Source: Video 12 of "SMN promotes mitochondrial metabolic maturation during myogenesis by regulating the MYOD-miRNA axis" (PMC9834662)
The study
The authors ask what the protein SMN, deficient in spinal muscular atrophy (SMA), does in skeletal muscle differentiation. They use cell lines, human iPSCs and muscle stem cells from newborn Δ7-SMA mice, and test adding the microRNAs miR-1 and miR-206.

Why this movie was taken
It is one of a set comparing myotubes from wild-type, Δ7-SMA and miR-treated Δ7-SMA muscle stem cells. This one is miR-treated Δ7-SMA (lentiviral delivery); the related figure panel uses gastrocnemius cells. Cultures were filmed under continuous square-wave electrical stimulation (25 V) and analysed with a Sony SI8000 motion imaging system. It is a single panel labelled ROI 0: the first frame is a greyscale transmitted-light view, the last a colour motion map. Colours represent computed motion, not a fluorescent marker; no colour key is shown, though red probably means faster and blue-purple slower. Frame interval and scale are not given.

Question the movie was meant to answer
During electrical stimulation, do these treated myotubes move, and where, when and how strongly?

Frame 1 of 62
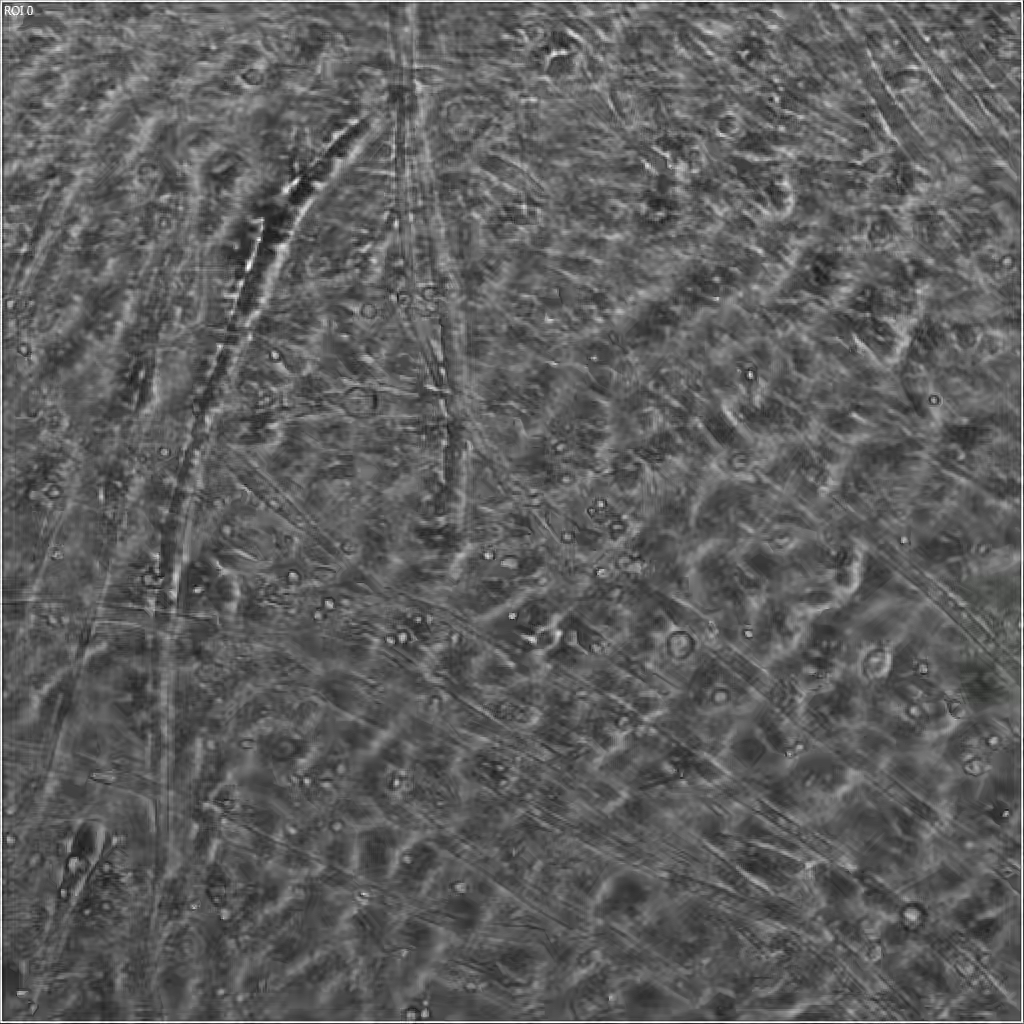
Muscle stem cells from Δ7-SMA mice, given miR-1 and miR-206 by lentivirus, have formed a dense culture crossed by long, narrow, smooth-edged cells, which are most likely myotubes made by fusion of many myoblasts. Several run nearly parallel as bundles while others cross at steep angles, so any shortening should pull along several axes rather than one. Between them lies a crowded bed of flatter cells, probably unfused myoblasts and fibroblast-like cells, with scattered small round bodies that may be dying or detached cells. One thick, curved cable stands out by its strong refractile edges, suggesting a raised myotube or bundle; transmitted light shows neither nuclei nor sarcomeres clearly enough to judge maturity.

In a working myotube, a field pulse depolarises the membrane, voltage sensors open ryanodine receptors, calcium leaves the sarcoplasmic reticulum, and myosin pulls on actin until calcium is pumped back. Twitching therefore tests the whole chain, from excitability to assembled sarcomeres, which SMN loss may impair and the microRNAs may help restore. This still frame shows elongated cells in place but cannot show whether they contract; motion along the myotubes, repeating with the pulses, would be the evidence.

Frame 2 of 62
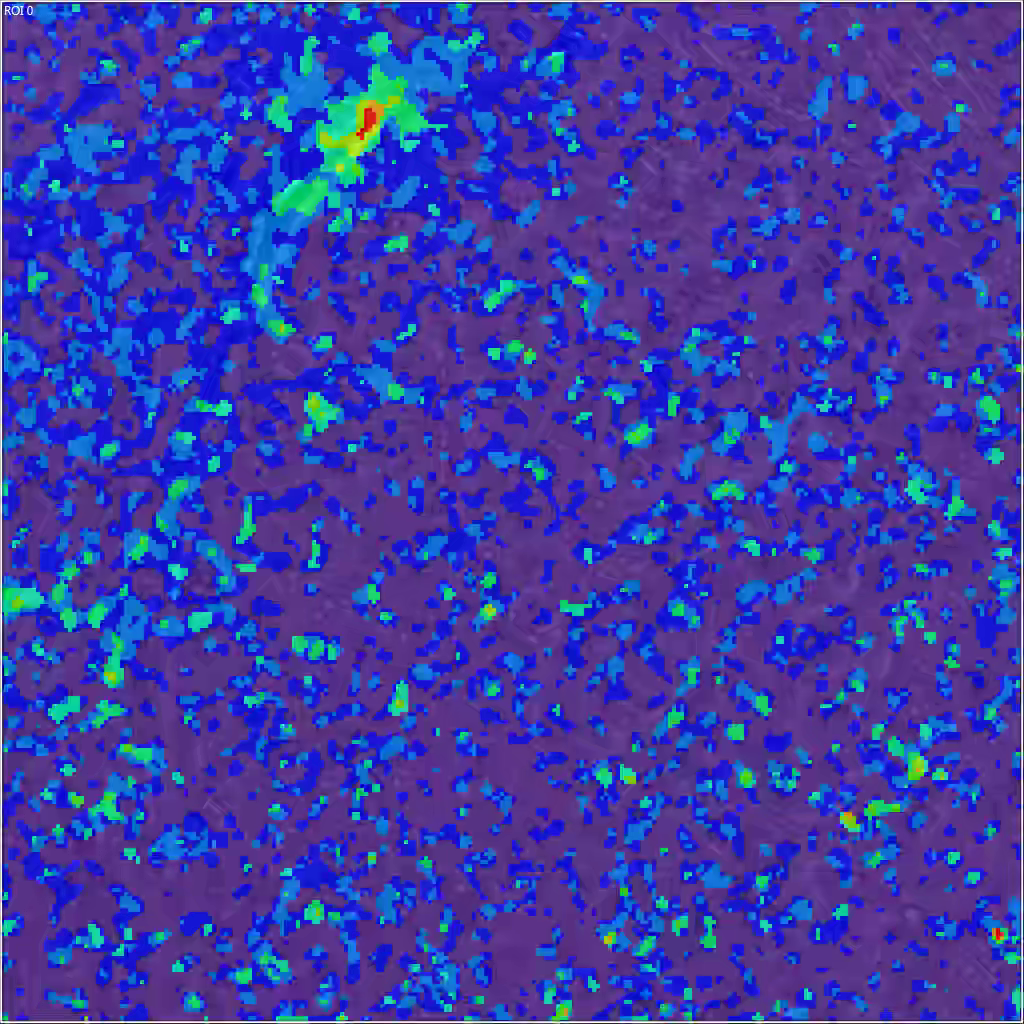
The thick, curved myotube or bundle is probably lengthening after a contraction that came before filming began, because the motion map picks out its upper half as a continuous band. The map gives speed without direction, but in the paired transmitted-light recording of this field the cable's upper end is drawn down along the cable at the start and moves back upward over the first frames. The fastest motion is at this upper end, where the cable nears the straight bundle, and it weakens down the cable into broken patches. Displacement adds up along a fibre away from its firmest anchorage, so this gradient could mean the upper end is held more loosely. Slower motion spreads into the cells around this end and to its left, probably carried passively through adhesions and matrix.

The diagonal myotubes show no comparable band, so pull along several axes is not evident yet. They may be unexcited, immature or between twitches. The isolated specks elsewhere are most likely tracking noise. One such movement cannot show that a pulse triggered the contraction; repeated bursts in this cable would.

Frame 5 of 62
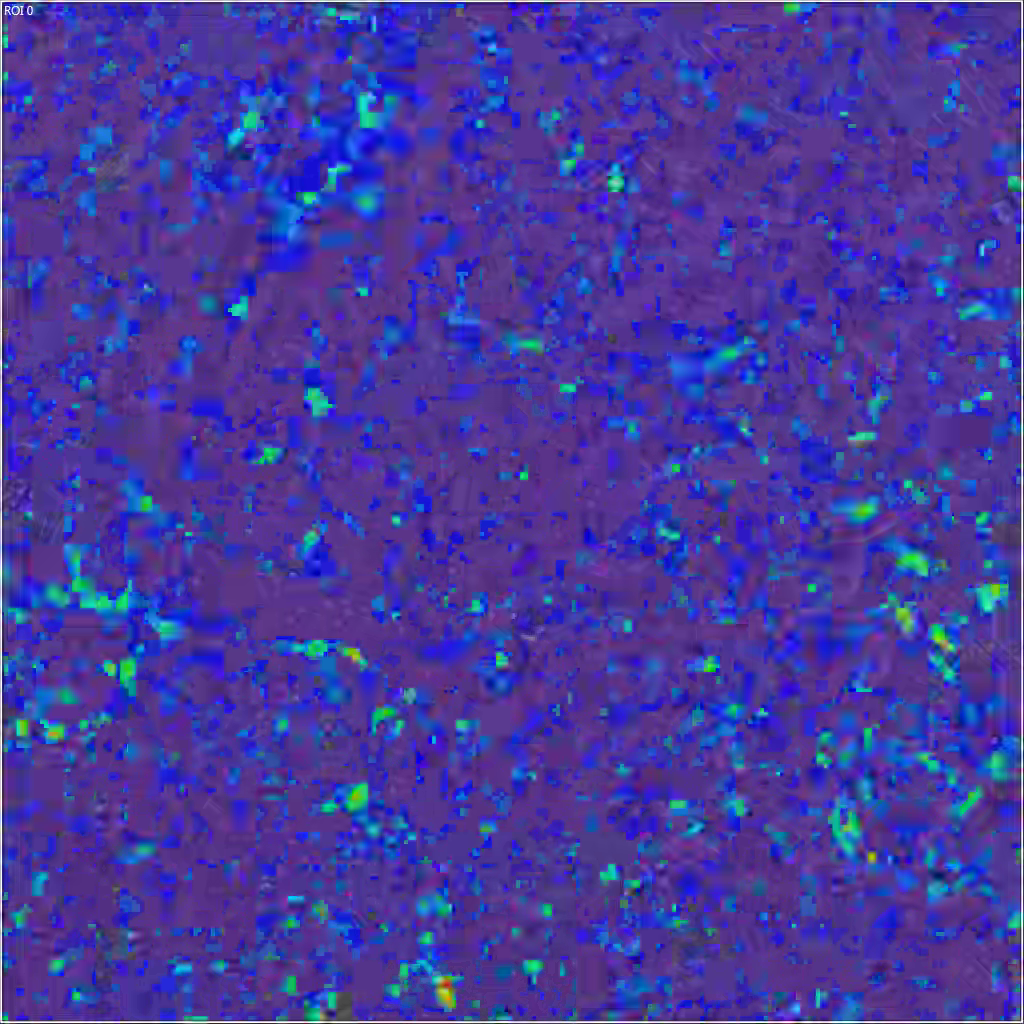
The thick, curved cable is coming to the end of its return to resting length. Its upper end stays fast at first, then slows, and by now only faint, broken patches remain along it. The slower motion in the surrounding cells fades over the same interval, which supports the idea that the cable was carrying them through adhesions and matrix.

A fade over a few frames fits a single mechanical event better than steady drift. It is probably late relaxation: calcium pumped back into the sarcoplasmic reticulum, cross-bridges detaching, and stretched matrix and neighbours pulling the cable back to length. Speed also falls to zero at peak shortening, but the paired transmitted-light recording shows the cable approaching its resting position, so a held contraction is unlikely. The contraction itself was not captured, so the link to a pulse remains untested.

No other myotube takes over. The short streaks among cells to the lower right and left flicker without forming a sustained band, so any contraction there is weak or absent.

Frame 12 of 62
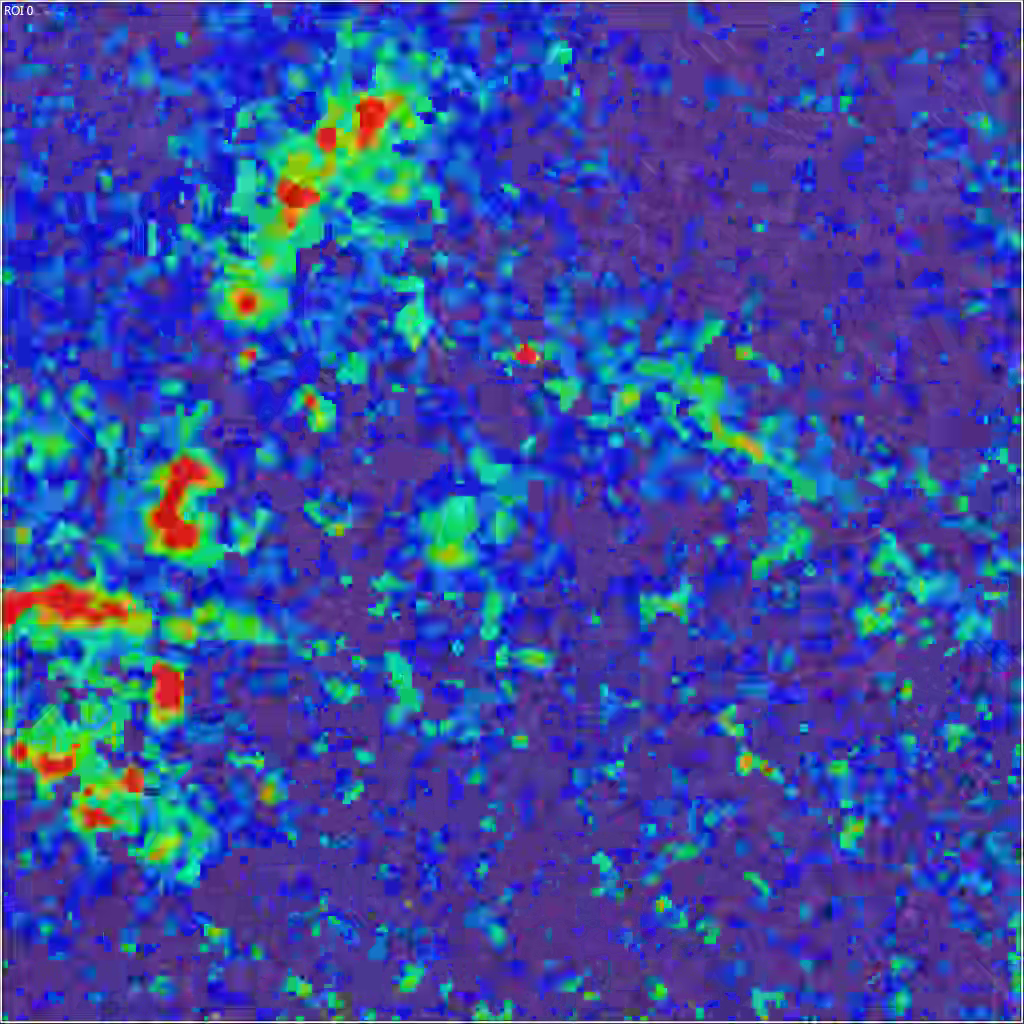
Several myotubes are now probably contracting together. After several frames of near-stillness, the thick cable's upper half starts moving fast within a single frame step. In that same step, motion appears along its lower course, along a roughly horizontal band at the left edge, in a cluster below that, more weakly at the lower end of the straight bundle near the centre, and along a diagonal band right of centre. The paired transmitted-light recording gives the directions: the cable's upper end is drawn down along its length, while the bundle's lower end moves up toward its middle, so at least two separate cells pull along different axes.

Because separate cells start together after a shared rest, a common trigger such as the field pulse is likely, recruiting each myotube through its own calcium release. Gap-junction spread or mechanical tugging could add to it, but the still upper right argues against a whole-dish jolt. The sudden start fits rapid calcium release and cross-bridge attachment better than slower relaxation. The left-edge band moves mainly across its own axis, so it may be partly carried by its neighbours. Repeats at a regular interval would strengthen the link to pacing.

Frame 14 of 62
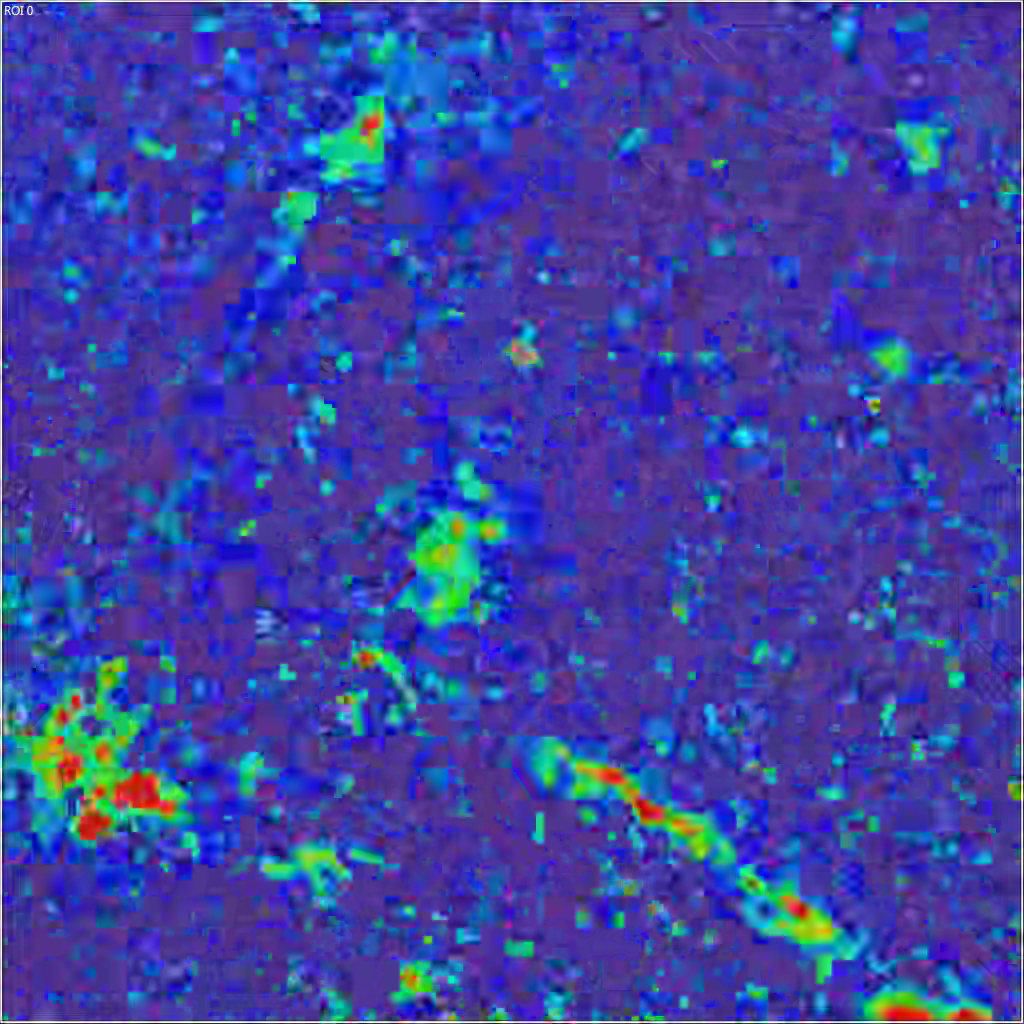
A second set of myotubes is now probably contracting as the first comes to rest. The thick cable stays fast for one more frame, then slows to patches at its upper end, while the horizontal band at the left edge fades from sight. As they quiet, a long diagonal myotube or bundle in the lower right moves suddenly along much of its length, and another band, roughly in line with it, moves at the bottom edge.

Quiet cells separate this diagonal from the cable, so passive tugging is an unlikely cause, and its narrow band suggests that it drags its neighbours little. Its late start means that the shared trigger I proposed cannot simply drive every myotube at once. Myotubes may differ in excitability or calcium-release delay, respond to different pulses, or fire spontaneously.

The lower-left cluster dips and then quickens again, and the lower end of the straight bundle moves faster as the cable slows. In the paired transmitted-light recording both are still being displaced in the direction they first took, so this is probably continued or staggered shortening rather than relaxation.

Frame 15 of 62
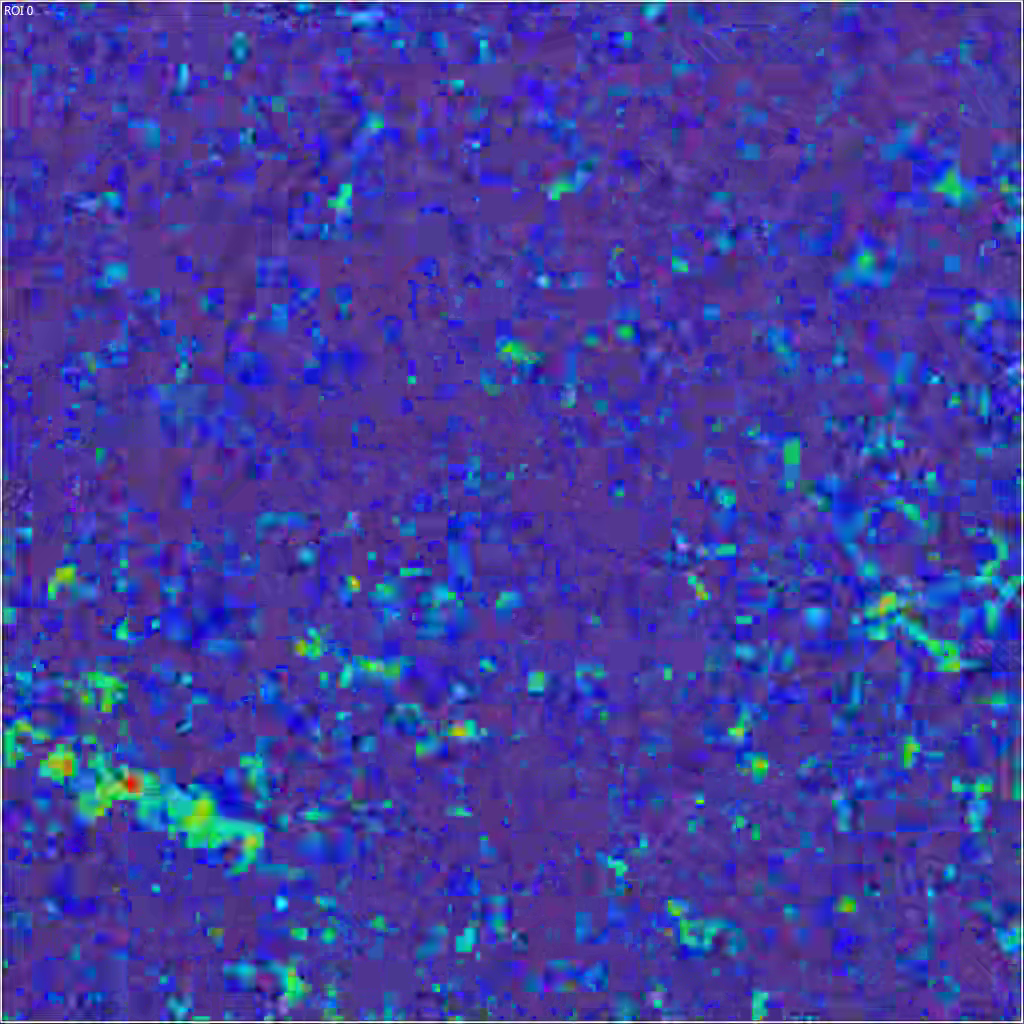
Most of the active myotubes have now stopped moving, and they stopped almost together. The long diagonal myotube in the lower right and the band at the bottom edge go from fast to near-background in one frame step, and the thick cable loses its last patches at its upper end and along its lower course. Such an abrupt stop suggests a brief twitch-like movement rather than slow creep. It probably marks a pause at peak shortening, when cross-bridges hold the cells still: in the paired transmitted-light recording the cable is at its greatest displacement from rest here, not back at its starting place.

The lower-left group is the exception: it slows but keeps moving, and its motion now forms an oblique band reaching further down and right. What I called a cluster is therefore probably an elongated myotube or several crossing ones. Its longer activity could reflect slower or staggered shortening, or early recoil against stretched neighbours. Faint streaks at the right are too weak to call contraction.

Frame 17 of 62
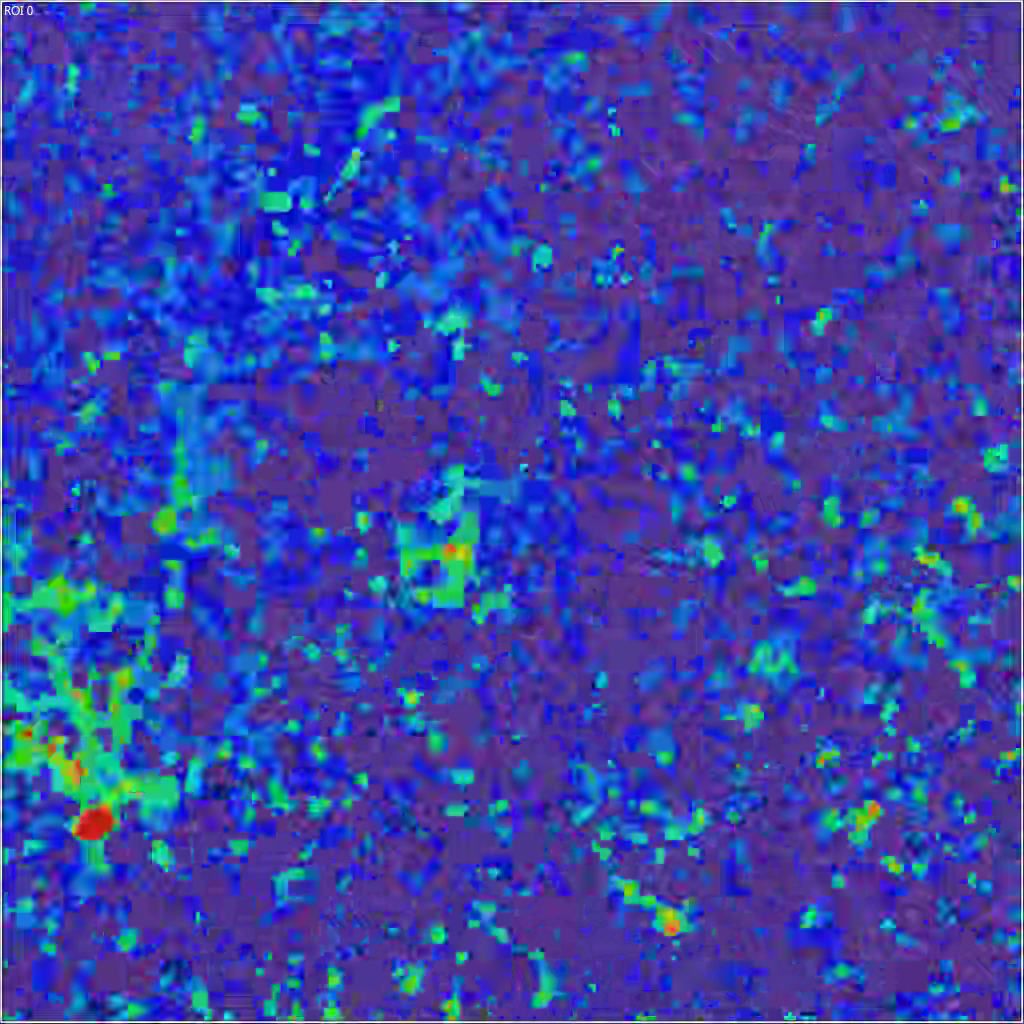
The lower-left muscle cells have probably begun to lengthen, and their slackening tension is letting a wide stretch of the culture creep back. The oblique band's far end goes quiet while two fast spots persist near its middle; then one very fast spot remains, with branching motion running up from it toward the left edge. The branching suggests several crossing myotubes rather than one, pulling on a shared junction or handing load to one another. In the paired transmitted-light recording these cells are moving back toward rest, which makes a second twitch unlikely.

Over the same two steps, slow motion builds across the upper left, with a steep streak leading down toward the active group; this streak is the thick cable's lower course, which starts back before its upper half. The breadth and low speed elsewhere suggest a cell sheet recoiling through adhesions and matrix. The much quieter upper right argues against a uniform focus shift or jolt. The central patch is the lower end of the straight bundle, also moving back from the position it reached during contraction. The lower-right diagonal shows only short fragments, so a coordinated movement there is not evident.

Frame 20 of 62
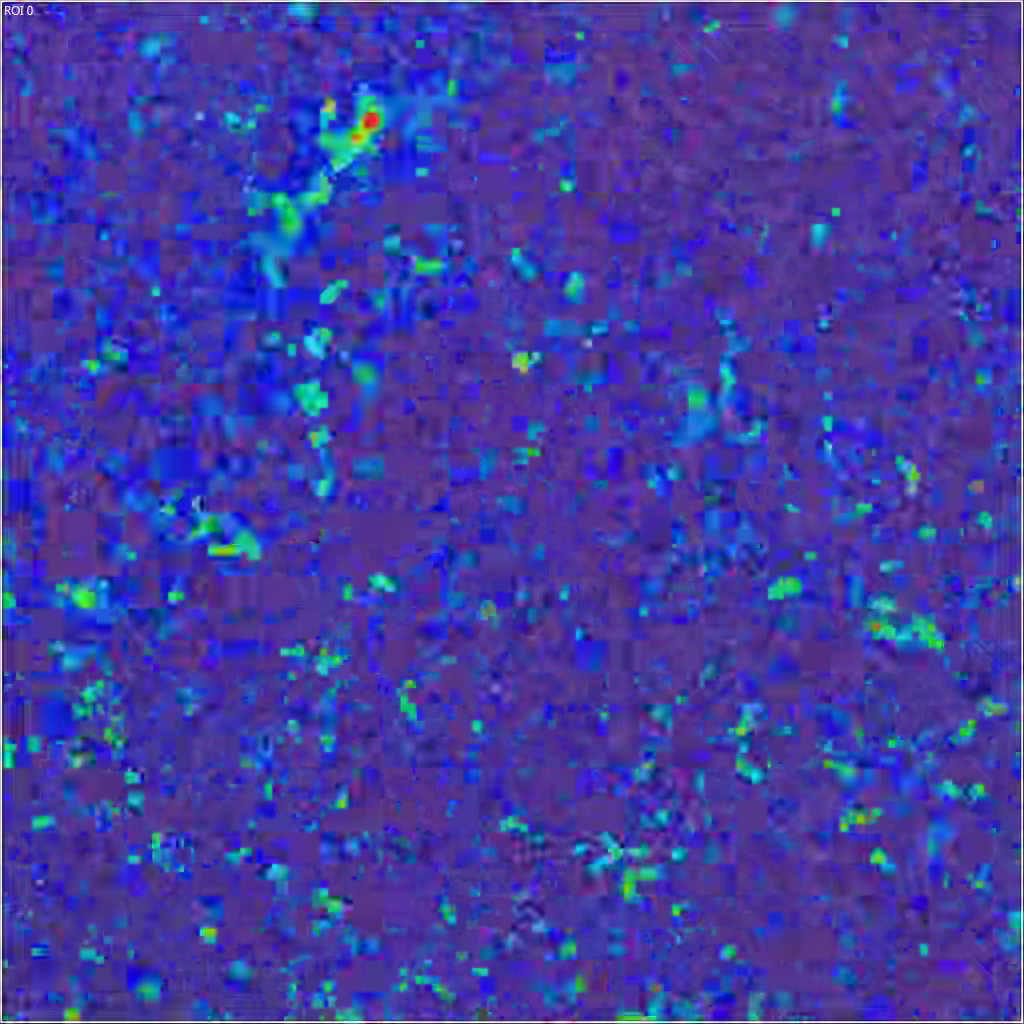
The thick cable is probably returning to its resting length as the lower-left group winds down. Within one frame step the very fast lower-left spot breaks into patches, while the cable's upper half, where only a short streak had moved before, surges as a broad band. The band lies where the cable moved fast during the contraction, and in the paired transmitted-light recording the cable's upper end is travelling back upward along it. Calcium reuptake and cross-bridge detachment would let stretched matrix and neighbours pull it back, and release of lower-left tension might help.

The band then narrows over two frames but keeps a very fast spot near its upper end, with slower motion trailing down it. Neighbouring cells are thus carried less, while the most loosely held end, which had the furthest to go, keeps moving. Broken patches between the cable and the straight bundle may mark cells linked to both, but they appear only in the latest frame.

The central patch at the bundle's lower end fades as that end settles. Each twitch therefore appears to have a fast outward movement, a pause and a slower return.

